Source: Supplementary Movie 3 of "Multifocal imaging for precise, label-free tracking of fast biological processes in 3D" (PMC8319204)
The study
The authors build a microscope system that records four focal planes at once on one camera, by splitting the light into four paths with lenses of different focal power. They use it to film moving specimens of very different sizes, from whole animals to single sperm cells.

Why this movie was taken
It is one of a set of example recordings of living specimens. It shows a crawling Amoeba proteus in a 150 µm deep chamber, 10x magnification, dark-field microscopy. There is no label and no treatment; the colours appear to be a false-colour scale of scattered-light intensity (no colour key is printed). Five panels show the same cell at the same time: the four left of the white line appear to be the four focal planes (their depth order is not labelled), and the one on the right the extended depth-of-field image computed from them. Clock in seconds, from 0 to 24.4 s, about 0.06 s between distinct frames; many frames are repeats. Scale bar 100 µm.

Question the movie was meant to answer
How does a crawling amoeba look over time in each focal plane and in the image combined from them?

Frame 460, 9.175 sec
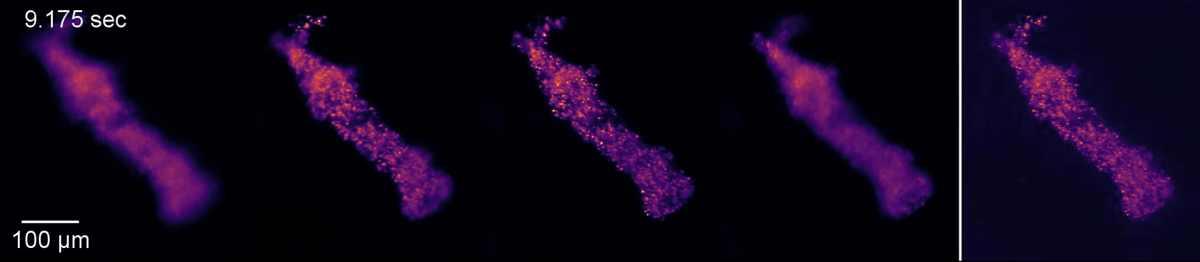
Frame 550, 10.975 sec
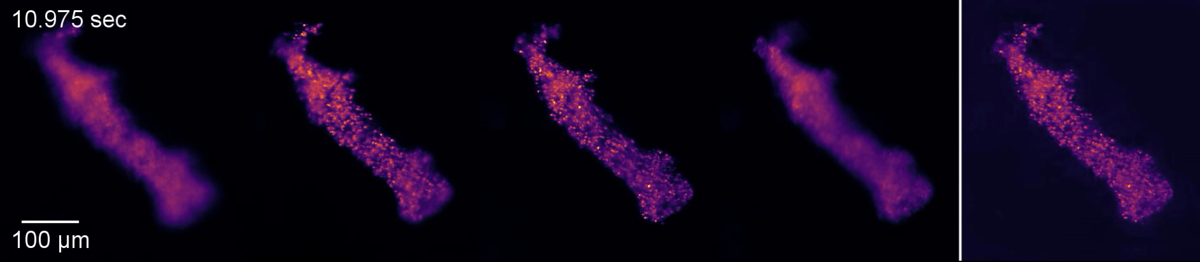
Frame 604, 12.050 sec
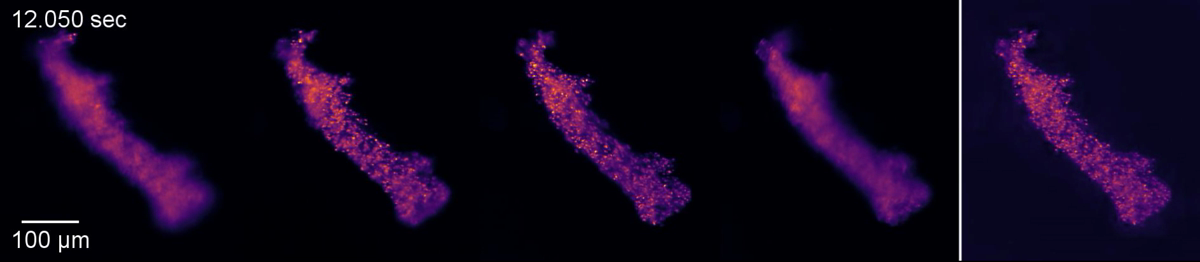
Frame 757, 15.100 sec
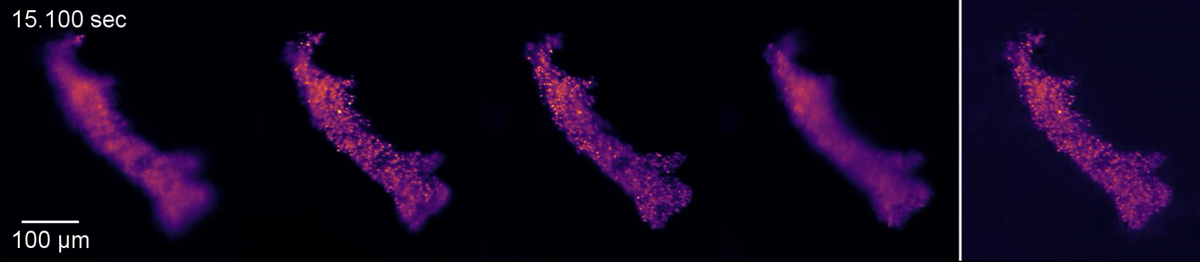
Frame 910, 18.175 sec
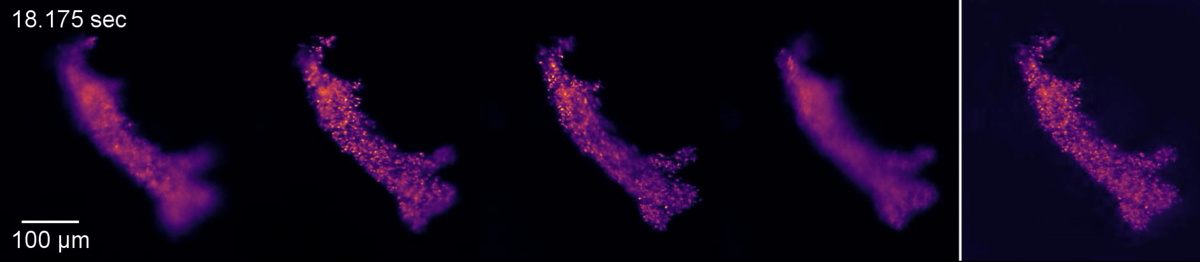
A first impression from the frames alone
The body bends first, and the new pseudopod then grows on the concave side. Seen: trunk and tail swing sideways from about 10.4 to 12.7 s while the front lags. Only from about 12.5 s does the shoulder on the newly concave side extend and fill with granules. A slight shoulder is already present before the swing, so the site may have been primed. Inference: bending may help choose the branch site, by compressing or buckling the cortex there, loosening its link to the membrane, or steering the stream into that wall. The usual view is that a new pseudopod causes the turn; here the order looks reversed. One event cannot show causation.

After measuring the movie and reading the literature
Amoeba's side arm budded before its body bent
In one crawling amoeba the trunk swung sideways just before a side arm grew out fast on the inner side of the bend, but the bud of that arm was already visible seconds earlier, and during a later, larger bend the arm almost stopped growing.

A crawling Amoeba proteus pushes cytoplasm forward from its rear and often has several lobes at its front. The first reader proposed that in this cell the trunk bent first and that bending helped place a new pseudopod on the concave flank. This is one branch in one cell, with two bends. Cause cannot be tested: that would need imposed bends in new cells.

The swing is real. Between about 9.4 and 12.2 s the mid-trunk moves sideways by about 23 µm, with the same timing in two planes and at three thresholds. Over half of it is displacement of the whole cell; bowing adds about 9-10 µm. The shoulder's fast advance in the lab frame does start as the swing ends, at about 12-12.8 s, and covers some 24 µm by 16 s. Material in the shoulder outruns the front from about 12.5 s.

The bud, however, came before the bend. A distinct bulge is visible by 6-7 s, after the broad front has begun to break up into lobes. Its notch deepens to 10-16 µm by 7.5 s. At that time the trunk was bowed slightly the other way; the bow changes sign only at 10.6-11.1 s. The site was therefore set before that flank became concave. Renewed growth is less clear-cut: measured against the front it starts at 8-9 s, together with the first trunk drift.

The second bend goes against bending as the driver. From 20 to 24 s bowing grows from about -19 to -31 µm in plane 2, yet the arm nearly stops (108 to 113 µm) and no new concave-side lobe appears. So 1 of 2 bends was followed by faster growth.

Two results go against my own reading. Over all 21 one-second bins, growth relative to the front correlates with bending rate (rho 0.56, p 0.008, both planes); after 9 s this is negative or absent, so it mostly contrasts a quiet and an active period. And my idea that arm and front compete for material holds only from 12 s (rho about -0.6, 10 bins), not over the whole movie. A mechanical boost to an existing bud remains possible.

The paper uses the cell only to show extended focus: Fig. 1 shows one late frame, and the text and Supplementary Information do not discuss its movement. The nearest paper I opened describes pseudopod splitting with a slow then fast tip in Dictyostelium; blebbing at concave membrane is known on another scale. What moved the cell is unknown. I rate the finding ordinary.

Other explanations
1. Bending chose the branch site (first reader): about 5%. For: concave flank, fast growth follows. Against: shoulder and notch exist at the same place 2-5 s earlier, when that flank was not yet concave by sagitta; 0 new concave-side lobes in the second bend.

2. The swing sped up a bud already there: about 15%. For: lab-frame fast phase starts at 11.9-12.8 s; growth relative to the front starts with the first drift, and the all-bin correlation is positive. Against: no break at 12.5 s in growth relative to the trunk; the second bend coincided with slowing (1 for, 1 against); after 9 s the correlation is negative or absent.

3. The new arm caused the bend (the usual order): about 10%; this can be true together with an early bud. For: bud first; its tip moved least during the swing (about 5 µm against 13 front and 23 trunk), as if attached. Against: the rear end moved too, and the bud was small.

4. Stage drift or artefact as the whole cause of the swing: under 5%. For: a common 13-14 µm shift. Against: displacement is not uniform, frames are smooth, both planes agree. The common part could still be a stage or fluid disturbance: the empty background gives no reference.

5. Depth motion: trunk plane-3/plane-2 sharpness fell from 1.16 to 0.85 between 9 and 12.5 s, so the swing may have a depth component; it does not explain the outline shift seen in both planes.

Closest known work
Nearest: PMC2668753 (opened). In Dictyostelium about 85% of new pseudopods arise by splitting of the present one; the future tip moves slowly first and reaches full speed within about 1 s of emergence; a new one is more likely shortly after the present one stops. Same: a lobe beside the broad front, slow then fast. Differs: much smaller cell, no trunk swing. Left as new here: only the timing of one swing against one branch in A. proteus, which does not support a bend-first rule.

PMC5532237 (opened): Dictyostelium blebs form preferentially at concave membrane, where tension helps detach it from the cortex; in elongated cells geometry alone predicts too many blebs away from the front. Same physical idea as the first reader's inference; differs in scale, protrusion type and organism.

PMC9986612 (opened): A. proteus membrane movement by light-sheet; pseudopods as cytoplasm flowing into a weakened surface under pressure. No bend-first branching in the passages read.

PMC3212573 (opened): Dictyostelium pseudopods adhere firmly during walking; nothing on bending in the passages read.

PMC2920832 (search abstract only): alternating pseudopod splitting. Seven searches found no report of trunk bending setting a branch site in a giant amoeba; older A. proteus work outside the open collection was not reachable.

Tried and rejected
- Repeated or spliced frames: none among decoded frames.
- Background as stage reference: too empty.
- Rigid rotation: linear fit explains 2% of the variance of sideways displacement along the cell, quadratic 81%.
- Buckling timed by sudden shortening: end-to-end length falls steadily, 419 to 392 µm from 0 to 12.5 s, no step at the swing.
- Lobe competition as a general rule in this cell: no relation over all 21 bins, only from 12 s; demoted to weak inference.
- Threshold choice: swing timing is stable; shoulder onset is not sharp, and plane 3 at threshold 130 deviates (50% prominence at 9.8 s against 11.5-11.9 s).
- Plane-3 tip trace drops out at 22-23 s, which spoils its last 1 s bin in a check.
- Flow estimates average stream and wall over about 15 px and cannot show thin early streams into the bud.

